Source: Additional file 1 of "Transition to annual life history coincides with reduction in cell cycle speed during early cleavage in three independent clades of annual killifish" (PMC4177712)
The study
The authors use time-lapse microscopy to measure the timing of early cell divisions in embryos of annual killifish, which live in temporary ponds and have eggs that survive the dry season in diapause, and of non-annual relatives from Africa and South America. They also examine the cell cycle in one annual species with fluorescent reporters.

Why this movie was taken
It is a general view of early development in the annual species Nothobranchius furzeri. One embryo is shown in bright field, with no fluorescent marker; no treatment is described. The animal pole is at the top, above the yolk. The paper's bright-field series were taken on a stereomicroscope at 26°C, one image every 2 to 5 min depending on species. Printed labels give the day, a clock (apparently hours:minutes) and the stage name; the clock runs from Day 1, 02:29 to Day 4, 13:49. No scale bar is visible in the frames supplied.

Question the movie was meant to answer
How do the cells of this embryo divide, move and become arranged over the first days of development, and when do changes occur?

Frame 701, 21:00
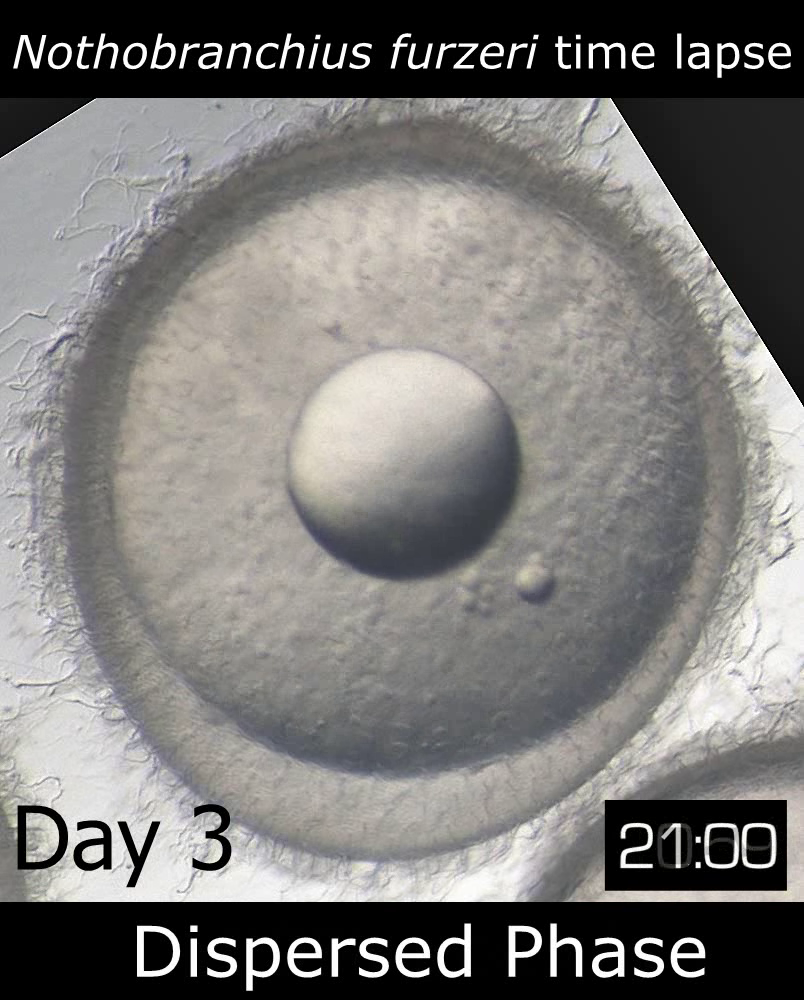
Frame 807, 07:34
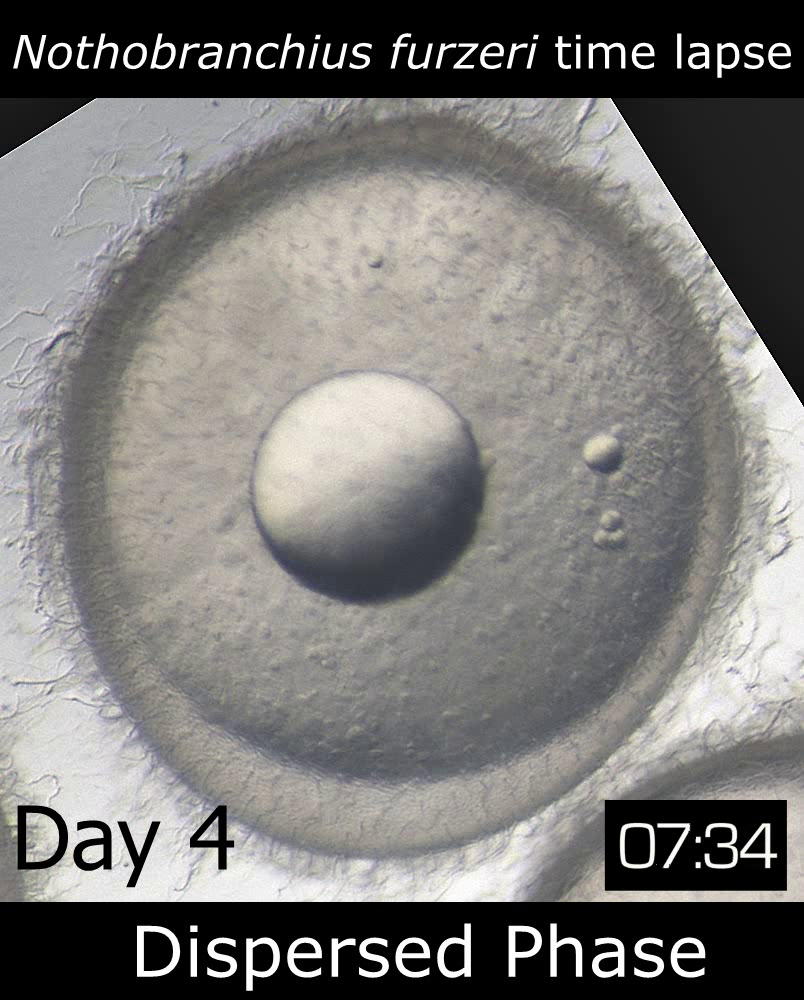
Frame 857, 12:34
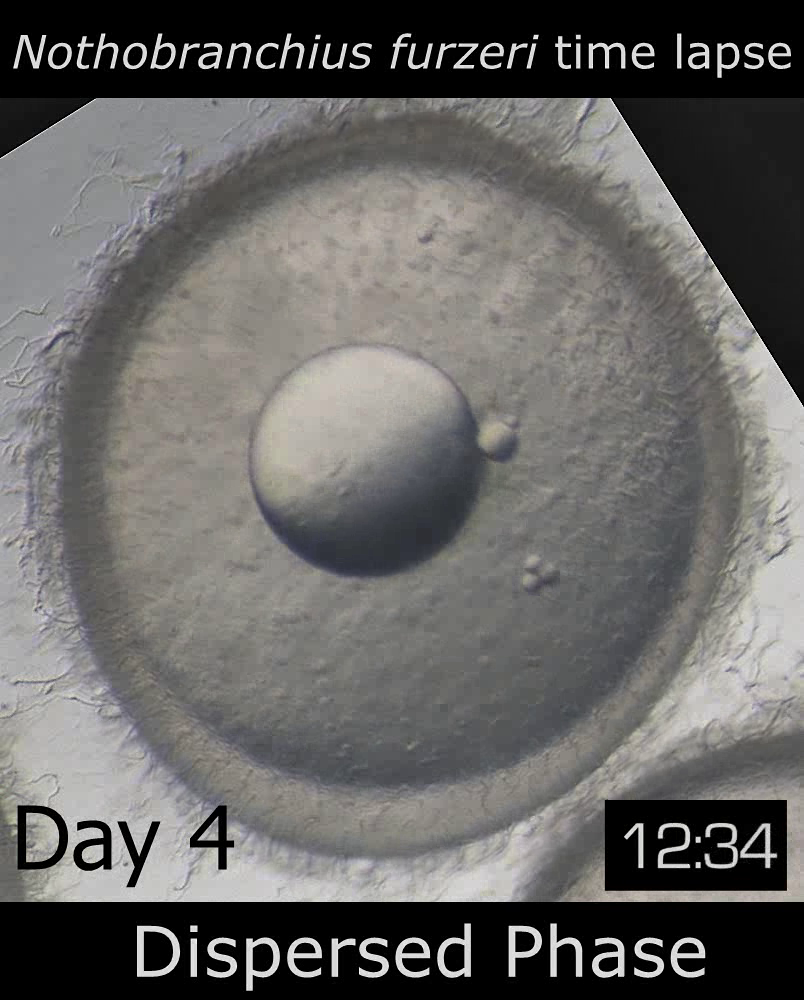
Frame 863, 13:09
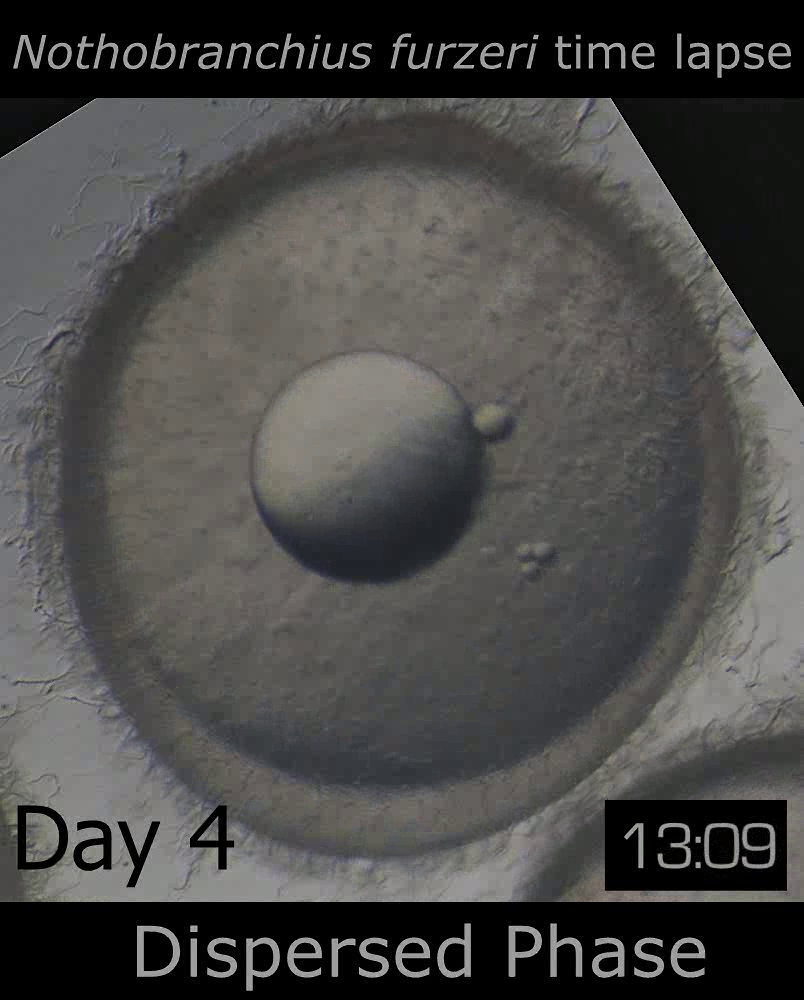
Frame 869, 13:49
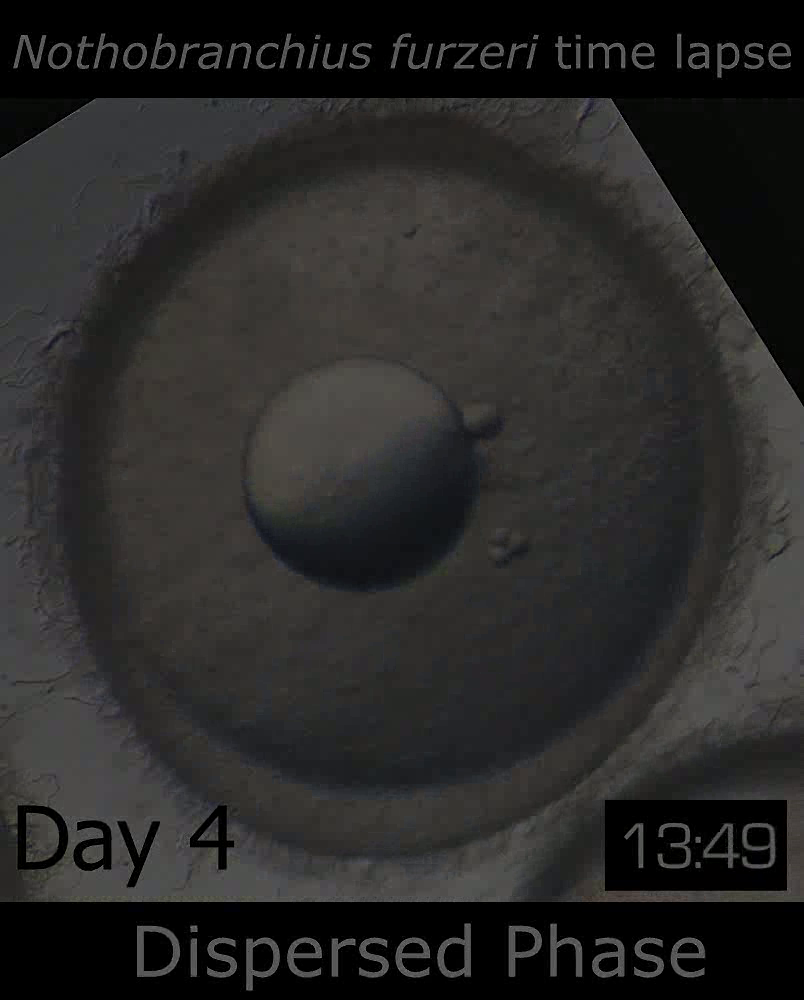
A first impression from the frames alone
The largest droplet stays nearly still for about a day, then begins large swings during the dispersed phase. Seen: from Day 3 01:49 to Day 4 01:49 the largest droplet keeps almost the same place within the chorion. From about Day 4 04:09 it shifts sideways, swings vegetally by roughly a third of its width by 08:59, and is back near its former height by 11:25. The chorion does not move with it. Known: lipid is buoyant. Inference: its resting place near the centre of view is probably the top of the egg, so leaving it needs a force such as yolk-surface contraction or cytoplasmic streaming, newly active after epiboly. Rhythmic contractions of the egg surface are known in medaka. Sampling every few minutes could turn a fast rhythm into an apparently slow swing. Rolling of the yolk inside the chorion is the main alternative.

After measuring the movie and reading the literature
Killifish yolk oil drop makes slow day-four excursions
In one killifish embryo the main yolk oil drop, after about a day at rest, slides about a third of its own width sideways, then down and back over several hours, while the egg shell stays in place and the cell-covered surface shows no matching shift; the cause is unknown.

An annual killifish egg carries several oil droplets, which in this embryo largely merge into one big drop over three days. The first reader noted that the drop rests for about a day and then swings during the dispersed phase. Tracking confirms this in 1 of 1 embryo, for one episode. From Day 3 01:49 to about Day 4 02:35 its centre stayed within 17 px; it then moved right, left, vegetally and back, each swing about 87 px or 0.37 of its diameter. Height recovered by about 10:30; sideways position did not. All 5 shell and background patches stayed within 10 px, and radius and sharpness were constant, so drift, defocus and fusion do not explain it. The smooth path argues against a fast rhythm sampled too rarely.

The main alternative was the whole yolk rolling inside the chorion, which is reported in killifish eggs. Surface cells should then shift by a similar amount. Local displacement had a zero median in 31 of 32 intervals. With fixed texture removed, whole-surface displacement was within 5 px in 17 of 20 intervals and the left region in 20 of 20. The 3 failures fall in the vegetal swing, at low correlation and not along the droplet's path, so rolling is unlikely rather than impossible. Both tracked small objects sometimes move opposite to the large drop, though at other times with it. The drop therefore most likely moves inside the yolk.

Why it moves is untested. The egg is fixed in agarose under a stereomicroscope, so the resting place is probably the buoyant top, and leaving it suggests a force. Yet no contraction of the yolk outline accompanies the swing, only slow swelling of about 2-7 px over Day 4. A shift of the dome's highest point remains possible. "Newly active after epiboly" is too strong: the large drop was displaced as far on Day 2, returning as its last large satellites fused. What differs on Day 4 is movement without fusion, roughly 6-8 hours after the dispersed-phase label appears.

The other two movies end before this stage or do not show droplets, so repetition is untested. The source paper never mentions droplets (Figs 2 and 7 seen). The nearest printed result opened is the free-floating, buoyant oil drop of hake eggs; no description of slow excursions in killifish was found in a limited open-access search. Filming several Day 4 embryos from the side and above, with a yolk-cortex reporter, would separate force from dome tilt.

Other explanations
1. Rigid rolling of yolk and cells in the chorion: 0.05. For: such rotation is reported in killifish eggs (PMC5465322); surface flow is unreliable in 3 of 20 intervals. Against: left region within 5 px in 20 of 20 intervals, tracks unbroken, droplets move differently.
2. Dish, stage or focus drift: below 0.02. Shell, radius and sharpness fixed.
3. Passive drift of the buoyant apex as the yolk dome reshapes: 0.35. For: outline changes on Day 4, most at the lower left; a free oil drop follows buoyancy (PMC10959951); some droplet moves are shared. Against: other moves are opposite; a fall and return do not match a slow one-way outline change. Dome height was not measurable from above.
4. Droplet contact or attraction: 0.15 as contributor. For: the small one is next to the large one at 781 and near 839-857, and fusions coincided with the Day 2 jump. Against: radius constant; a much smaller droplet is unlikely to drag the large one.
5. Aliasing of a fast rhythm: 0.05. Against: smooth path over about 30 samples, no softened edge although source frames are cross-blended.

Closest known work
Nearest, PMC10959951 (opened, passages): hake eggs have a free-floating oil drop in the yolk that shifts upward by buoyancy until a yolk-syncytial layer holds it. Same: drop mobile within the yolk. Differs: species, stage, passive uprighting. Left as new: a slow, spontaneous excursion away from the resting place and back, in 1 killifish embryo.
PMC5465322 (opened, passages): annual killifish Austrolebias; embryo rotation inside the chorion and transient contractions of enveloping-layer cells. No droplet motion in the passages returned for droplet/oil/lipid.
PMC6842169 (opened, passages): N. furzeri dispersed phase with FUCCI; no droplet movement in the passages.
PMC10067630 (opened, passages): model of killifish cell aggregation; no droplets in the passages.
PMC12912265 and PMC8585776 (abstracts only, not opened): actomyosin flow and tension in the zebrafish yolk cell; a possible motor only.
Rhythmic contractions in medaka eggs are known from memory; no paper was found by search, so a lead only.

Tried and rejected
First Hough-circle script gave no output; replaced by an oriented-gradient detector. First surface-flow test on median-subtracted images gave large peaks at frames 797, 803 and 815, probably ghosts of the moving droplet; masking every place the droplet ever occupied left 3 of 20 intervals above 5 px, at frames 801, 807 and 813. Triplet tracking falls to correlation 0.49 at one printed time, so its correlations are weak evidence. A rhythm was not claimed: too few swings. "Newly active after epiboly" was tested and weakened: the droplet was displaced as far on Day 2, and by eye a small droplet travelled round the yolk on Day 3 while the large one stayed still (not tracked automatically before frame 749). A dark streak in one kymograph near x=250 follows the droplet's left edge and was not used.

